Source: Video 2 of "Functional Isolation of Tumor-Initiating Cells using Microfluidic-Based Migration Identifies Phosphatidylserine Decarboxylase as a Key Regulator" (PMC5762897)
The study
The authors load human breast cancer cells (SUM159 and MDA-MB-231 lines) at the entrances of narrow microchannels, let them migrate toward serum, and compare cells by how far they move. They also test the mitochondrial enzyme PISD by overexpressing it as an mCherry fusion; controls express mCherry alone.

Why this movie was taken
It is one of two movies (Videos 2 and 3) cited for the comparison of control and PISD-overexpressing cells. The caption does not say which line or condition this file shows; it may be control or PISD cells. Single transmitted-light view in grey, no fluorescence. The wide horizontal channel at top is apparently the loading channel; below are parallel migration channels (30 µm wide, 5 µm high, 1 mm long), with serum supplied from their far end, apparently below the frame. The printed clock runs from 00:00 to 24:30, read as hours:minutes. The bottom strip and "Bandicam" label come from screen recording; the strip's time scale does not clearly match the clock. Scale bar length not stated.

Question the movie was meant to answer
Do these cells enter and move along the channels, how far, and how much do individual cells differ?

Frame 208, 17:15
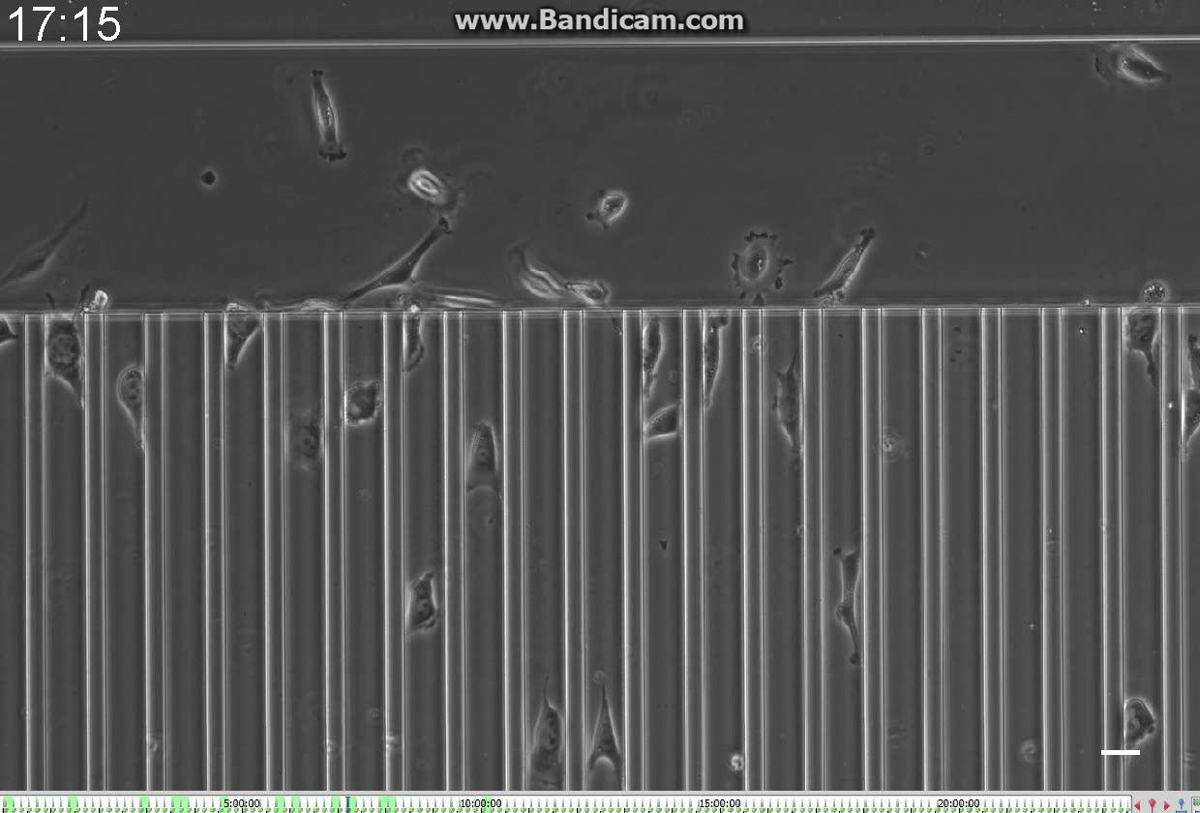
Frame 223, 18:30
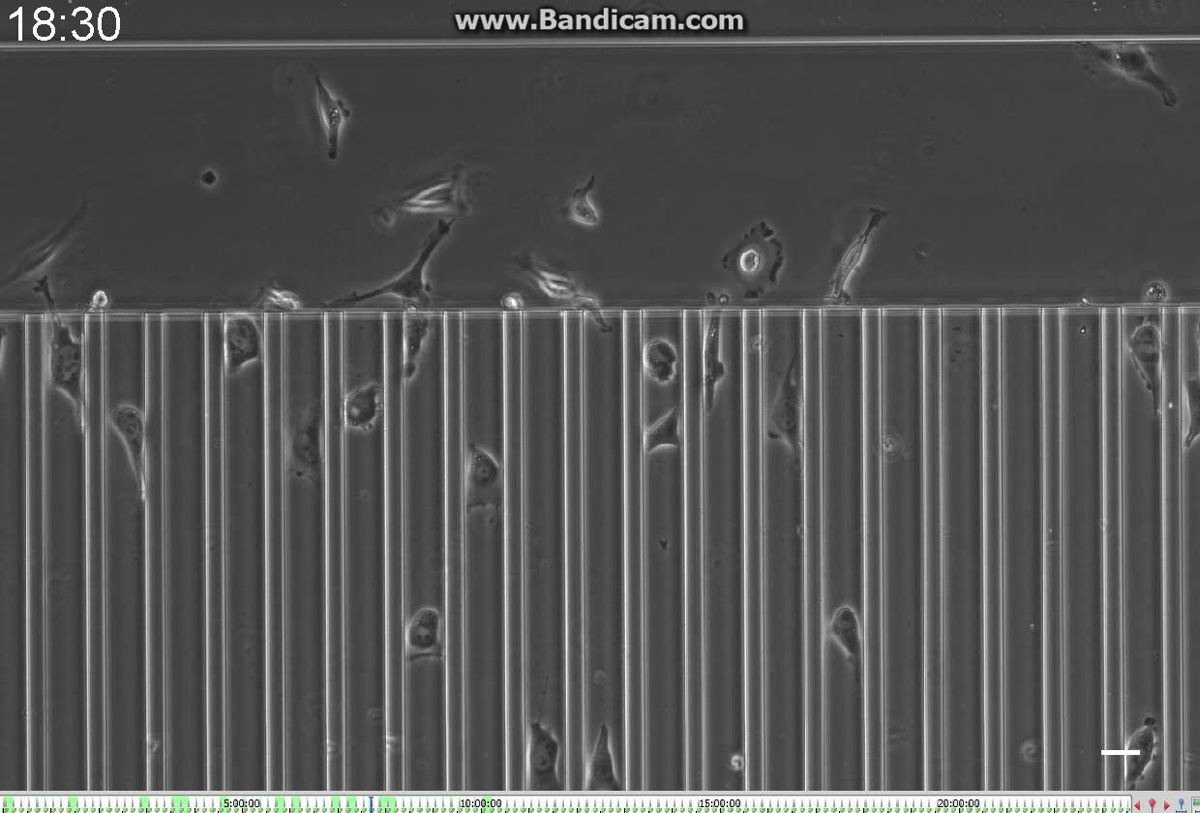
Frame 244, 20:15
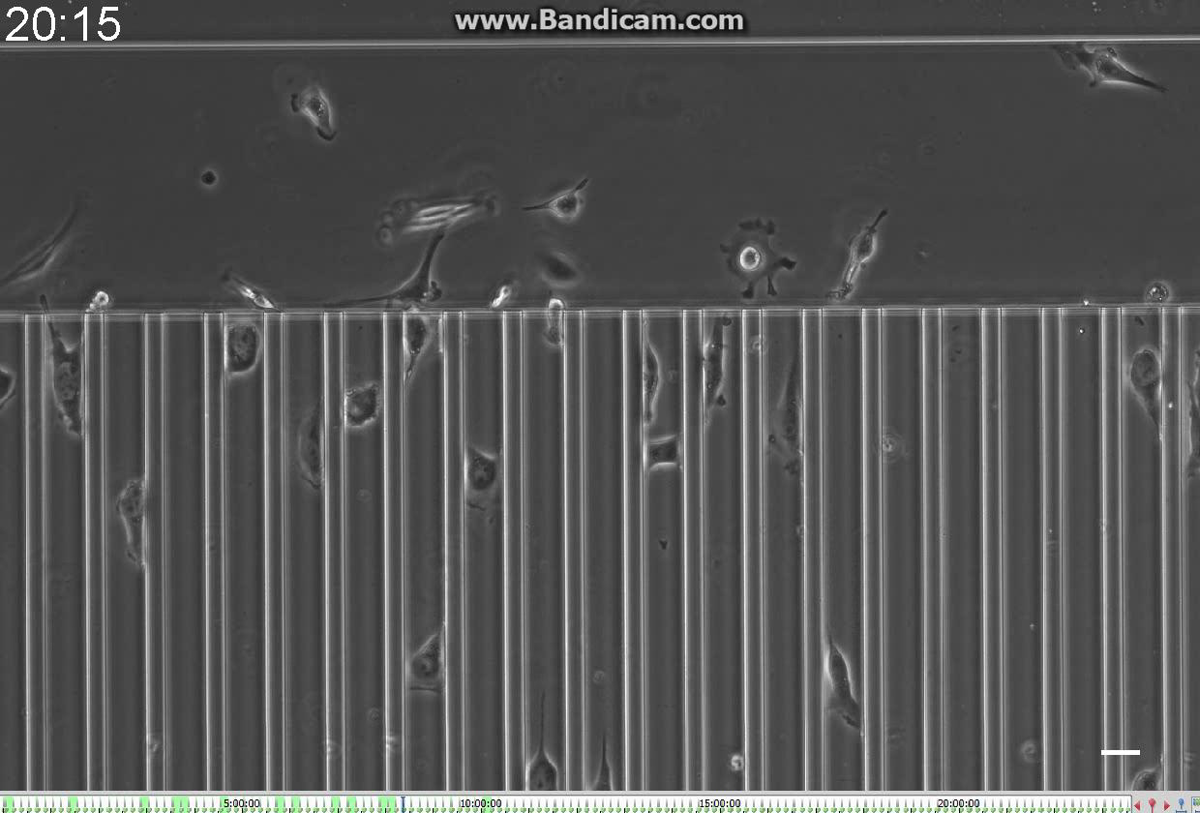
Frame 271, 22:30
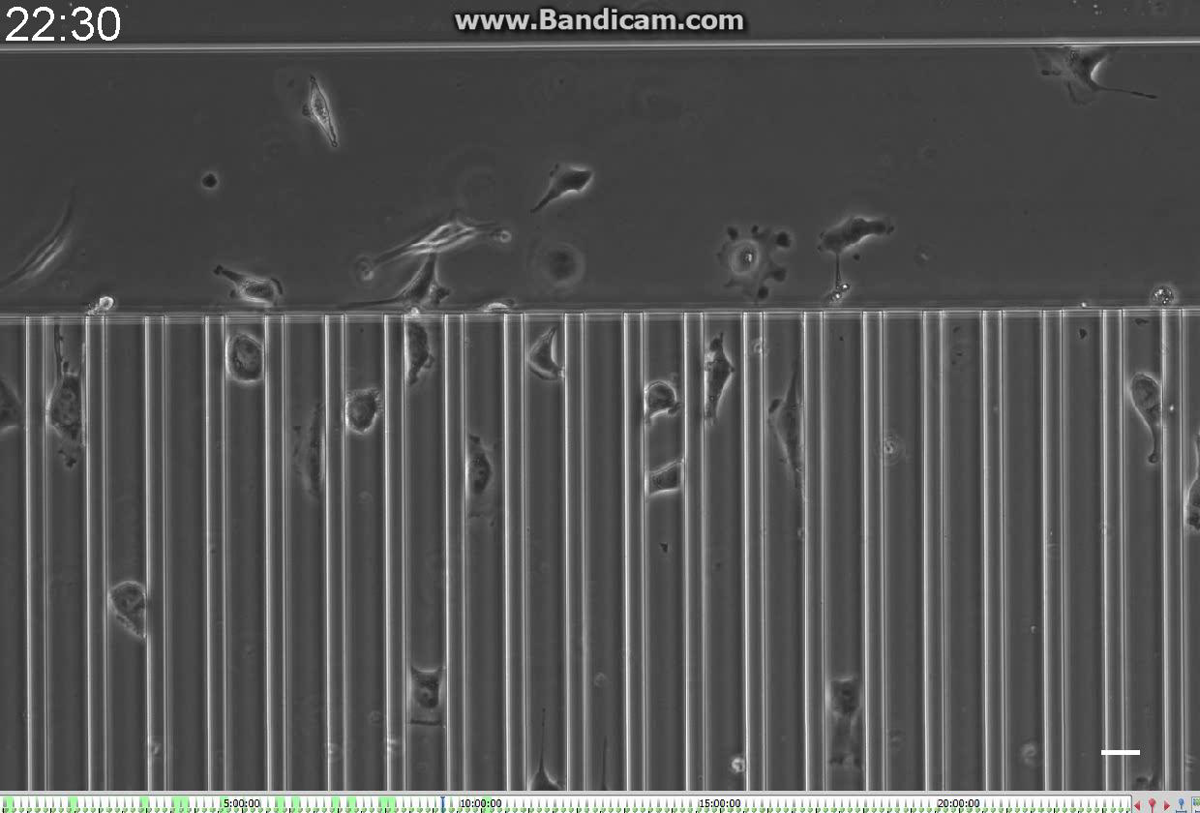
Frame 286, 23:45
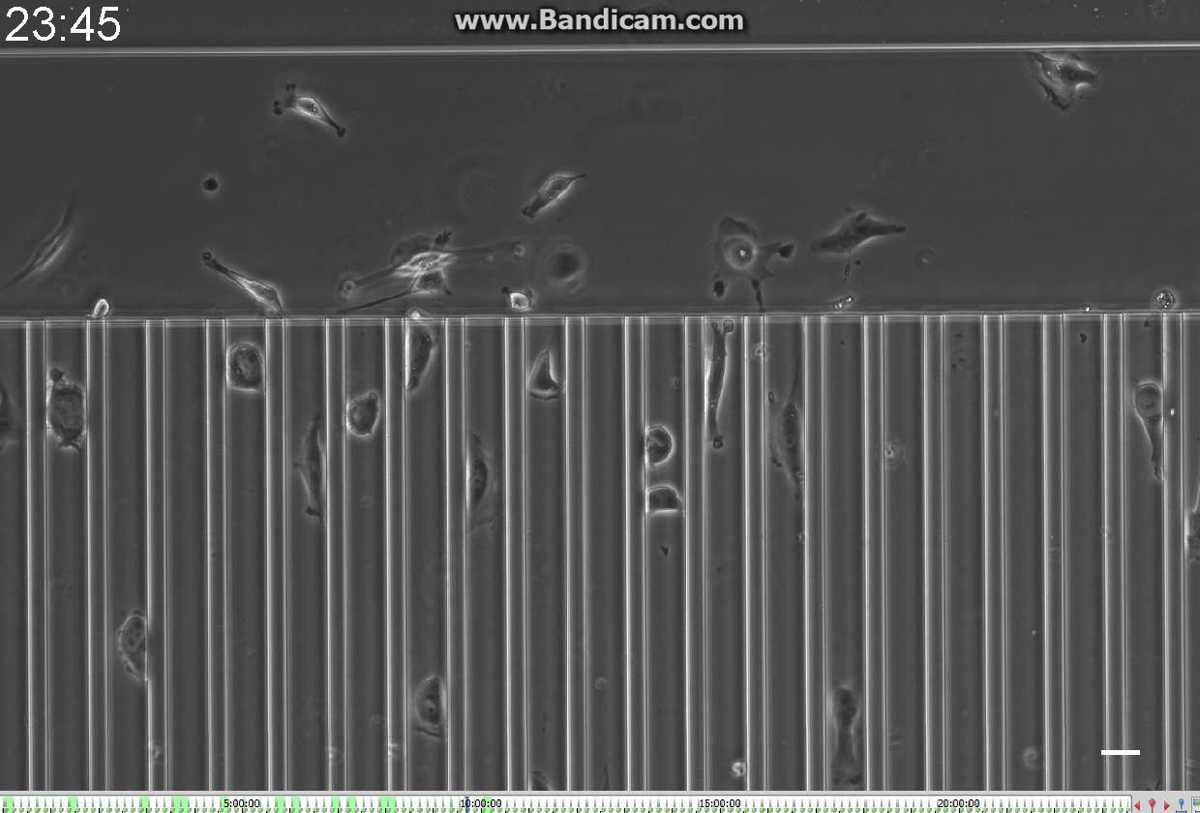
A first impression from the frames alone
Wall-bridging cell switches repeatedly between square and triangle, apparently losing the same rear corner. Seen: the cell spans the channel with sharp corners and taut edges. It is four-cornered at about 16:45-17:15, triangular at 18:10-18:30, square at 20:15-21:00, triangular at 21:40-22:20, square again at 22:30-23:05, then domed and finally round by 24:30. Both triangular phases appear to lack the loading-chamber-side corner on the same wall. The notes record only one square-to-triangle change. Established: contractile cells pinned at discrete adhesions take polygonal shapes with inward-curved edges. Inference: the cell sits near a balance between wall adhesion and contraction, with one weak site that fails and re-forms, so it works like a tension gauge while hardly travelling.

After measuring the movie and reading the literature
Bridging cell's rear corners let go in turn
One breast cancer cell stretched across a narrow channel switches twice between square and triangle because its front creeps forward steadily while its two rear corners advance in uneven steps at different times.

The limits first: this is one cell and two cycles, sampled every 20-25 minutes, with no adhesion or force signal. The test for left-right antiphase did not give a firm answer, and of the two cells measured only this one shows the repeated cycle.

The observation itself is real. The cell spans its channel from about 16:20 and passes through four-cornered, triangular, square, triangular and four-cornered shapes before doming and rounding. Using distinct, drift-corrected images, rear-edge tilt rises from about 2 to 15-21 px, falls to about 0.5, jumps to 21-23, then falls to 4. The front edge, measured the same way, stays at 1-6 px, so rotation is excluded. The missing corner is the left rear one in both triangles. A cruder mask disagrees at 19:50 and 20:15, probably because it merged with the upper cell's tail.

Following the edges separately changes the meaning. The front advances steadily at 10.4 px/h, about 8 um/h if the 40 px lumen is 30 um. The rear moves in steps: the left by 14 px, then the right by about 25 px, the left by 21 px, then the right by about 20 px. The steps are not cleanly separate: the left also advanced during the start of the first right catch-up, and each right catch-up took several images. A triangle is the stage when the right side still holds a tail; a square is when both sides are level. The cell travels over 70 px at its front, and the left releases lie about 36 px apart, so the idea of one weak wall site failing and re-forming in a nearly stationary cell is not supported. That the corners are adhesions under contractile tension is plausible from edge shape and from work on pinned cells, but untested here.

Cell A in the same movie carries tails on either wall, right in 17 and left in 2 of its images, without a clear cycle; cell B shows none. Two bridging cells in Movie 3 change polygonal shape without a clear repeat, and Movie 1 is too coarse. The upper neighbour does not time both cycles.

The source passages, Figs 1 and 4 and supplement text report migration distance, not shape cycles; supplementary plots were read by legend only. Stepwise rear retraction is known, and a model already links stick-slip and rocking motion to adhesion on stripes. The original bipedal paper could not be opened. This is a clear example of known crawling; a two-wall gait remains unproven. Scoring many bridging cells at 1-2 minute intervals across channel widths would decide it.

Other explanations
1. Nearly stationary tension gauge with one weak wall site (first reader): against, since the front moves about 73 px and the releases are about 36 px apart. A cell-intrinsic weaker left side remains possible (2 of 2 triangles lose the left). Probability 0.1 for the original form.
2. Neighbour effect: the upper cell's tail lies along the left wall near the first release (16:45-17:40) but also in the square phase (19:50-20:15), and it is compact at the second release. It may have helped the first release and may relate to the final rounding (f281-286). Probability 0.1 as driver of both cycles.
3. Rotation of a rigid cell: excluded, front tilt 1-6 px while rear tilt swings 0-23.
4. Drift, focus or repeated frames: excluded for the shape change.
5. Independent release of two sides that happened to alternate: not excluded; with 4 main steps and overlap between sides it is at least as likely as a coupled gait.
6. Final rounding as mitosis or detachment: cannot tell; the movie ends. It was also round at 14:25-15:20 without dividing.

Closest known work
Nearest opened: PMC3669322 (passages read), a model with steady versus stick-slip motion, shape oscillations, and rocking 'bipedal' motion on adhesive stripes, citing keratocyte experiments. Same: stepwise and rocking crawling. Differs: a model of keratocyte-like cells, not a wall-bridging cancer cell. What is left as new: one such example between two channel walls, over hours.
PMC10881163 (passages read): fibroblasts have irregular, abrupt retraction of a narrow trailing edge; same behaviour, no two-wall geometry.
PMC7380942 (passages read): RhoA-Rac1 waves proposed to trigger periodic rear retraction, MDA-MB-231; no left-right alternation in the passages read.
PMC3086868 (passages read): keratocytes at high adhesion show protrusion waves (100-400 s) and left-right asymmetry; cites oscillatory trailing-edge retraction.
PMC8391736 (passages read): inward-curved edges between adhesions explained by actomyosin tension.
PMC2849068, Barnhart et al. 2010, 'Bipedal locomotion in crawling cells': could not be opened; its left-right alternation is recalled, not read.
PMC6412509: abstract only, channel width and myoblast migration.

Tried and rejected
Rotation (front tilt flat). One fixed wall site (releases about 36 px apart). Neighbour contact as timer of both cycles. Mask tracker as main measure (wall halo, and merging with the upper cell at 19:50-20:15). A statistical claim of antiphase (-0.46 against other shifts at -0.43; step correlation -0.35). A general alternating gait: cell A's tail was right in 17 and left in 2 images; no clean repeat in Movie 3. Literature searches found no direct match for alternating rear release in wide channels.

